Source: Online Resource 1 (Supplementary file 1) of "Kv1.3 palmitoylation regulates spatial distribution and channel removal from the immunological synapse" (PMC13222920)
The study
The authors ask whether Kv1.3 carries the lipid modification palmitoylation, and what this does to the channel at the immunological synapse, the contact between a T cell and an antigen-presenting cell. They compare normal Kv1.3 with a mutant, Cys less, in which all intracellular cysteines (the possible palmitoylation sites) are replaced by serine.

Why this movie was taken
It is part of the functional tests. Human primary CD4+ T cells were loaded with the calcium dye Calbryte 630 AM (brighter when calcium rises) and filmed by confocal microscopy with Raji B cells as partners. Three columns: CTRL (T cells with only their own Kv1.3), WT (electroporated with normal Kv1.3-YFP) and Cys less (electroporated with mutant Kv1.3-YFP). Top row: dye signal in false colour, with an intensity bar at the right. Bottom row: transmitted light view. The methods give 0.1 s per frame for 1 min, but the file has 359 frames and no printed clock, so timing is uncertain. Scale bars probably 5 µm, as in the matching figure.

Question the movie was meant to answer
How does T cell calcium behave during contact with B cells, and does it differ between the three conditions?

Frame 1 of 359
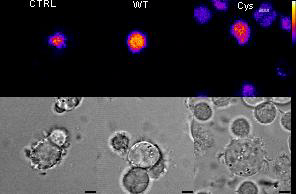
A T cell reads antigen on a B cell through its receptor. In T cells generally, PLCγ then makes IP3, the ER releases calcium, and STIM1 opens Orai1 channels. Incoming calcium would depolarise the membrane and choke its own entry, but Kv1.3 lets potassium out and preserves the driving force. Kv1.3 also gathers at the synapse. Palmitoylation, a lipid attached to cysteines, could help hold it there, so the experiment asks whether extra Kv1.3, with or without those cysteines, alters the calcium response.

In the control column, the small dye-loaded T cell already sits against a larger, granular, unlabelled cell, presumably a Raji B cell. The Cys less T cell likewise abuts a large granular partner, and its Calbryte signal exceeds that of several loaded neighbours away from that partner. This fits contact-driven calcium elevation, though uneven dye loading could also explain it. The WT cell is brightest, but its signal does not line up cleanly with one cell in the transmitted view, so its contact is less certain.

Without a pre-contact baseline, I cannot say whether these cells are resting or already signalling. Calbryte is a single-intensity dye, so each cell's change over time will tell more than brightness differences between columns.

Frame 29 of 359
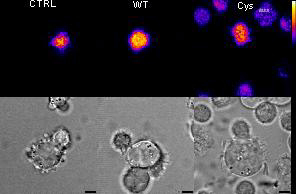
The T cells stay engaged with their partners while their calcium drifts upward, without the abrupt jump that would mark the main response. The control cell dims slightly to about frame 15, then brightens, and its dye-filled area grows by about half by frame 29. That could be early calcium entry, but movement into the focal plane would look similar. The WT signal starts highest and creeps up by about a tenth, so it is not simply a fixed dye load.

The Cys less cell gains slightly and stays well above its loaded neighbours, so the channel's cysteines are not visibly needed to keep this signal up over this interval. It changes shape, losing its rounded outline and broadening where it meets the large cell. In T cells generally, actin remodelling spreads the contact and brings more receptors to it, which is probably happening here.

The WT signal and the small cell touching the large granular one both move slightly the same way. That cell may be the source, with the two views offset, but they do not overlap.

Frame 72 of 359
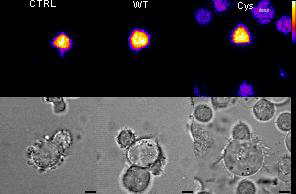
The Cys less and control T cells now make their first steep calcium responses, and the WT signal climbs alongside them. The Cys less cell's steep phase comes first: after a slight dip its Calbryte signal climbs from about frame 50 to 72, while the side facing the large partner flattens and roughly doubles in width. Its loaded neighbours stay dim, which argues against a general focus or illumination change. A widening synapse probably engages more receptors and drives store release, then Orai1 entry, though Calbryte cannot separate the two. A small point also appears at the cell's far pole, in the transmitted view.

The control cell creeps upward until about frame 65, then steps up more abruptly. The WT signal gains by about a fifth, and its centre begins to reach the top of the display, so its cell is probably responding too.

The mutant therefore does not prevent a rise, but the cell probably also keeps its own Kv1.3.

The small WT-column cell moves about 2 µm toward its partner (if the bar is 5 µm) while the signal stays put, so their match is uncertain.

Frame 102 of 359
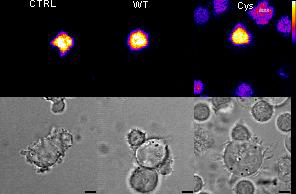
The control and Cys less T cells sustain the calcium they have just raised, rather than producing a brief spike. In T cells generally, ER stores empty quickly, so a lasting plateau needs Orai1 entry, with potassium leaving through Kv1.3 to maintain the driving force. That is probably happening here, although Calbryte does not reveal the calcium source.

The control cell, with only its own Kv1.3, climbs further after about frame 90. Its dye-filled body extends toward the junction and along the partner's flank, while its once-distinct outline blends into the partner. It is probably spreading its synapse by actin-driven protrusion, but spreading could also alter how much dye lies in focus.

The Cys less cell keeps its broad base and high signal, and its far pole is now drawn toward a point in the transmitted view. One loaded neighbour away from the partner brightens by about half while another stays flat, so not every rise reflects contact with the large cell.

The WT signal still creeps upward. Between frames 100 and 102 its whole transmitted view slides, debris included, which is a view shift rather than cell movement. The small attached cell now lies under the signal, so it is probably the source.

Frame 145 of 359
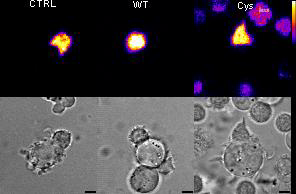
The Cys less T cell is polarising along the axis of its synapse while its calcium stays high. Its base remains flat against the large partner, and the point at its opposite end lengthens, filling with dye from about frame 109 and ending in a thin spike by frame 145. This resembles a uropod, the rear that T cells generally form when actomyosin contracts away from the leading edge or contact. Its Calbryte signal dips briefly as the tail fills, then recovers, so calcium entry probably continues without the channel's cysteines, although its own Kv1.3 may contribute.

The control cell now holds a notched shape, with two arms either side of a hollow facing its partner, as if cupping it. Its signal peaks near frame 120 and eases by frame 145, perhaps as pumps catch up with entry. Its outline is distinct again, so the earlier blending was probably partly focus.

The WT signal keeps up its slow climb, and by frame 145 about half its area is near the top of the scale, which could hide a further rise. It fits the small attached cell well at frame 116, then slips partly off it by frame 145 as that cell broadens at the contact, so the match is probable rather than secure.

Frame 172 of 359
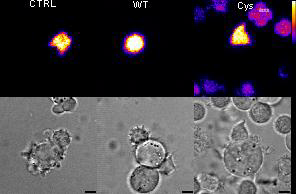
The Cys less T cell partly withdraws its tail while keeping its broad attachment and high calcium. Between frames 145 and 172 the thin rear point shortens into a blunter cone, yet Calbryte stays bright throughout the body. A uropod-like rear is therefore not needed to hold the plateau; local actomyosin contraction probably remodels it while synaptic signalling continues.

A dim, dye-loaded cell with an irregular outline appears below, apart from the large partner. Its blurred transmitted outline sharpens just before its dye shows, so it is probably settling into the focal plane; its dimness may reflect focus or dye load as much as low calcium.

The control cell partly fills the hollow facing its partner by frame 172 without a clear calcium step, so its synapse probably keeps rearranging during a sustained response. Its outline grows rougher, which may be membrane ruffling or a focus change.

The small cell in the WT column bristles with fine projections, probably actin-based. The near-saturated WT signal largely overlaps it but drifts slightly away, leaving the match imperfect. All three signals persist, with no condition difference resolved.

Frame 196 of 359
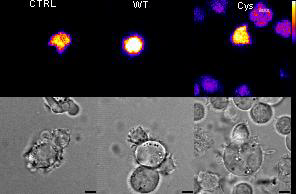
The Cys less T cell holds its calcium plateau while its rear continues to retract. The tip becomes a blunt corner by frame 196, yet Calbryte stays bright and the flat base persists. From about frame 184 the cell turns glassy in transmitted light and its lower edge blends into the partner. It is probably thickening or tilting over the partner's surface, though a focus change would look similar. Either way, signalling outlasts the polarised shape, so entry through Orai1 probably continues.

The irregular loaded cell below also pulls in its side extension and rounds up. Its signal becomes more compact and slightly brighter but stays far below the attached cell's, so rounding alone, which could simply gather dye into focus, does not produce the high signal.

The control cell loses part of its plateau. Its signal falls just after frame 172, recovers briefly around 185 to 190, then drops again to roughly a tenth below its starting level for this interval, while the hollow facing its partner reopens. Pumping may be outpacing entry, but its outline blurs at the same time, so lost focus could contribute. WT remains near saturation, hiding any modest rise, while a small cell on its partner's other flank turns from angular to ruffled, probably through actin remodelling.

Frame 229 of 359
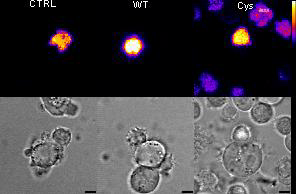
The Cys less T cell gives up its polarised shape without giving up its calcium. The blunt rear corner shrinks steadily and is gone by about frame 223, leaving a smooth dome on a base that stays flat against the large partner. Calbryte stays high throughout. Actomyosin tension at the rear has probably relaxed while the synapse keeps signalling; in other T cells, receptor activation can itself leave cells without a uropod (PMC2928276). The bright, lens-like centre in transmitted light suggests the cell has become rounder and thicker, so some brightness could be added depth.

The control cell's signal stays low, reaching a trough near frame 205 and recovering only slightly before easing again by 229. Pumping may be outpacing entry, or less dye lies in focus. Its ruffled outline becomes smooth and round on the free side, while the dye keeps its hollow toward the partner. That hollow follows the partner's rounded edge, with an arm on either side, which supports cupping, although overlap between the two cells in depth could also contribute.

The WT signal eases slightly from its peak, though much of its area is still near the top of the scale, and its small spiky cell stays attached. No condition difference emerges.

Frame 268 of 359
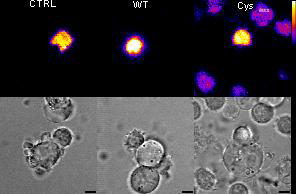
The attached T cells keep their calcium raised, and the control cell regains much of what it had lost. Its Calbryte signal is patchy and low until about frame 242, then becomes brighter and more even, about 15% higher by frame 268. Renewed Orai1 entry supported by its own Kv1.3 could do this; in mouse T cells, calcium oscillations are more frequent in synapse-forming cells than in lone ones (PMC7084896). A small change of focus remains possible. The hollow in its dye persists and still fits around the partner's rounded edge, as cupping would.

The control cell's large partner also changes: rounded bulges become distinct along its side away from the T cell. They resemble blebs, where membrane lifts off the actin cortex, although small attached bodies are possible.

The Cys less cell remains a flat-based dome. It brightens briefly near frame 261, then falls back, within its earlier fluctuations. The loaded cell below it brightens modestly as its outline becomes rounder and sharper, so focus probably contributes there.

The WT signal is slightly below its earlier peak but stays near saturation, and its spiky small cell appears more compact. No condition difference is resolved.

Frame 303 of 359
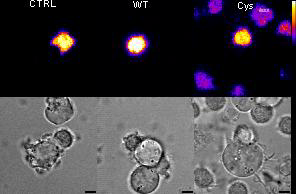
The Cys less T cell rounds off its flat synaptic base while its calcium remains raised. Its dye-filled body keeps a dome shape until about frame 291, then the base narrows and its corners round off by frame 303. The contact may be shrinking as cortical actin rearranges, but the large partner's outline sharpens at the same time, so a new focal plane could also expose a rounder section. Calbryte eases slightly without collapsing, so continued calcium entry remains likely.

The WT signal makes a small step up between about frames 292 and 300, with more of its area reaching the top of the scale. Renewed entry could cause this, but the bright body also enlarges and shifts, so a change of focus is possible.

The control cell keeps its plateau, ending slightly brighter after small fluctuations. Its partner's rounded bulges fade into a ragged edge, which could be bleb retraction or defocus.

The small WT-column cell loses many distinct spikes and broadens against its partner, probably through actin remodelling. The WT signal stays round and drifts the opposite way, further weakening their match. No condition difference is resolved.

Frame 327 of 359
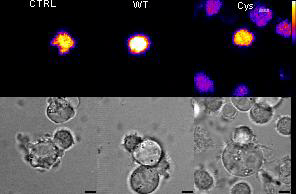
The Cys less T cell broadens again along its partner while its calcium stays raised. Its round dye-filled body widens by about frame 315 and settles into a low oval by frame 327, still pressed against the large cell. I read the earlier narrowing as the start of losing the synaptic base, but it did not continue. The contact is probably being remodelled by cortical actin rather than dismantled, though tilt or focus could contribute. Calbryte dips near frame 311, recovers by 323 and eases again, within its earlier fluctuations, as expected if entry and pumping stay roughly balanced.

The control cell's signal declines modestly and becomes patchier, but its round outline and attachment persist. Pumping may slightly exceed entry, or less dye lies in focus. On the partner's far side, material extends outward as an irregular projection, perhaps blebbed membrane or loosely attached bodies.

WT remains near saturation, so no modest change can be read. No condition difference is resolved.

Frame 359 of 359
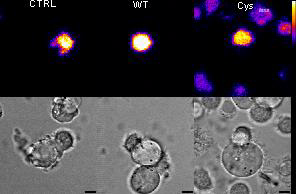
The attached T cells finish the movie with calcium still raised, as expected if entry continues to balance pumping. In the control cell, Calbryte brightens in the main body from about frame 343, while the two arms flanking the hollow dim by frame 359. Calcium usually evens out quickly across so small a cell, so this split more likely reflects thinning or out-of-focus arms, or dye-filled cytoplasm shifting into the body, than a local calcium signal. On its partner's far side, the irregular projection stretches into a longer strand, perhaps shed membrane or debris.

The Cys less cell stays pressed against its partner with its base flat again. Its signal recovers a little to about frame 350 and eases in the last few frames, within its earlier fluctuations. One unattached neighbour brightens around frames 335 to 354, then eases, so calcium or focus varies without contact with that partner too.

WT stays saturated over much of its area. All three signals rose and stayed raised, so the cysteines are not visibly essential, but one cell per condition, probable native Kv1.3, the uncertain WT match and WT saturation leave any difference unresolved.

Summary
A T cell that recognises antigen releases stored calcium and then draws more in through Orai1, while potassium leaving through Kv1.3 preserves the driving force (PMC11331042). These steps are known from other work; Calbryte reports only the resulting calcium. The control and Cys less cells already touched large partners, probably B cells, at frame 1. All three signals then rose. The Cys less cell climbed steeply from about frame 50 as its base widened, flattening out near frame 85. The control cell crept up from about frame 20, stepped up after 65 and peaked near 120. The WT signal started highest and climbed slowly from the start until about frame 160, when over half its area was near the top of the scale. On the plateau, the control sagged to a trough from about frames 205 to 235 and recovered by 275, WT eased and stepped back up at 292 to 300, and Cys less varied least. Meanwhile the Cys less cell drew out a pointed rear, small by frame 72 and dye-filled from 109, lost it by about 223 and stayed attached. At 0.1 s per frame the movie would last only 36 s, but the true interval is uncertain.

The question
Partly answered. The control and Cys less T cells raise calcium during contact and hold it, as frames 1, 72, 102, 268 and 359 show. The WT signal also rises, but its contact is only probable: it fits the small attached cell well at frames 102 and 116 and poorly at 1 and 359. The WT transmitted view slides as a whole between frames 100 and 102 while the dye view does not, so the two are not reliably aligned. The mutant thus does not abolish a sustained response, although native Kv1.3 probably remains in that cell. The movie does not resolve a difference between conditions: there is one highlighted cell each, no pre-contact baseline, unknown dye load, and saturation that hides the WT peak. Many cells with baseline-normalised traces are needed.

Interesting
The Cys less cell makes and loses a uropod-like rear (about frames 72 to 223) while its calcium stays high. Signalling at an established contact may not need that polarity, and in other T cells receptor activation can leave cells without a uropod (PMC2928276). I am fairly confident of the shape change, less so of its cause. Blocking myosin II while imaging calcium and F-actin in three dimensions would test it.

Loaded cells with no visible contact with the large partner also brighten: two neighbours roughly double, one by frame 116 and the other by about 343, while a third does not rise with the first, so a shift of the whole view is unlikely. This could be spontaneous calcium activity, unseen contacts or focus; confidence in the cause is low. A ratiometric dye, volume imaging and T cells without B cells would separate these.

The control cell's dye-filled body keeps a hollow that follows its partner's rounded edge (frames 145 to 359), as if cupping it, and that partner shows rounded bulges away from the T cell at frame 268 and a trailing strand at 359. Blebbing could reflect cortical stress or early death, but attached debris is possible; confidence is low. A membrane label, annexin V and unpaired B cells would help.

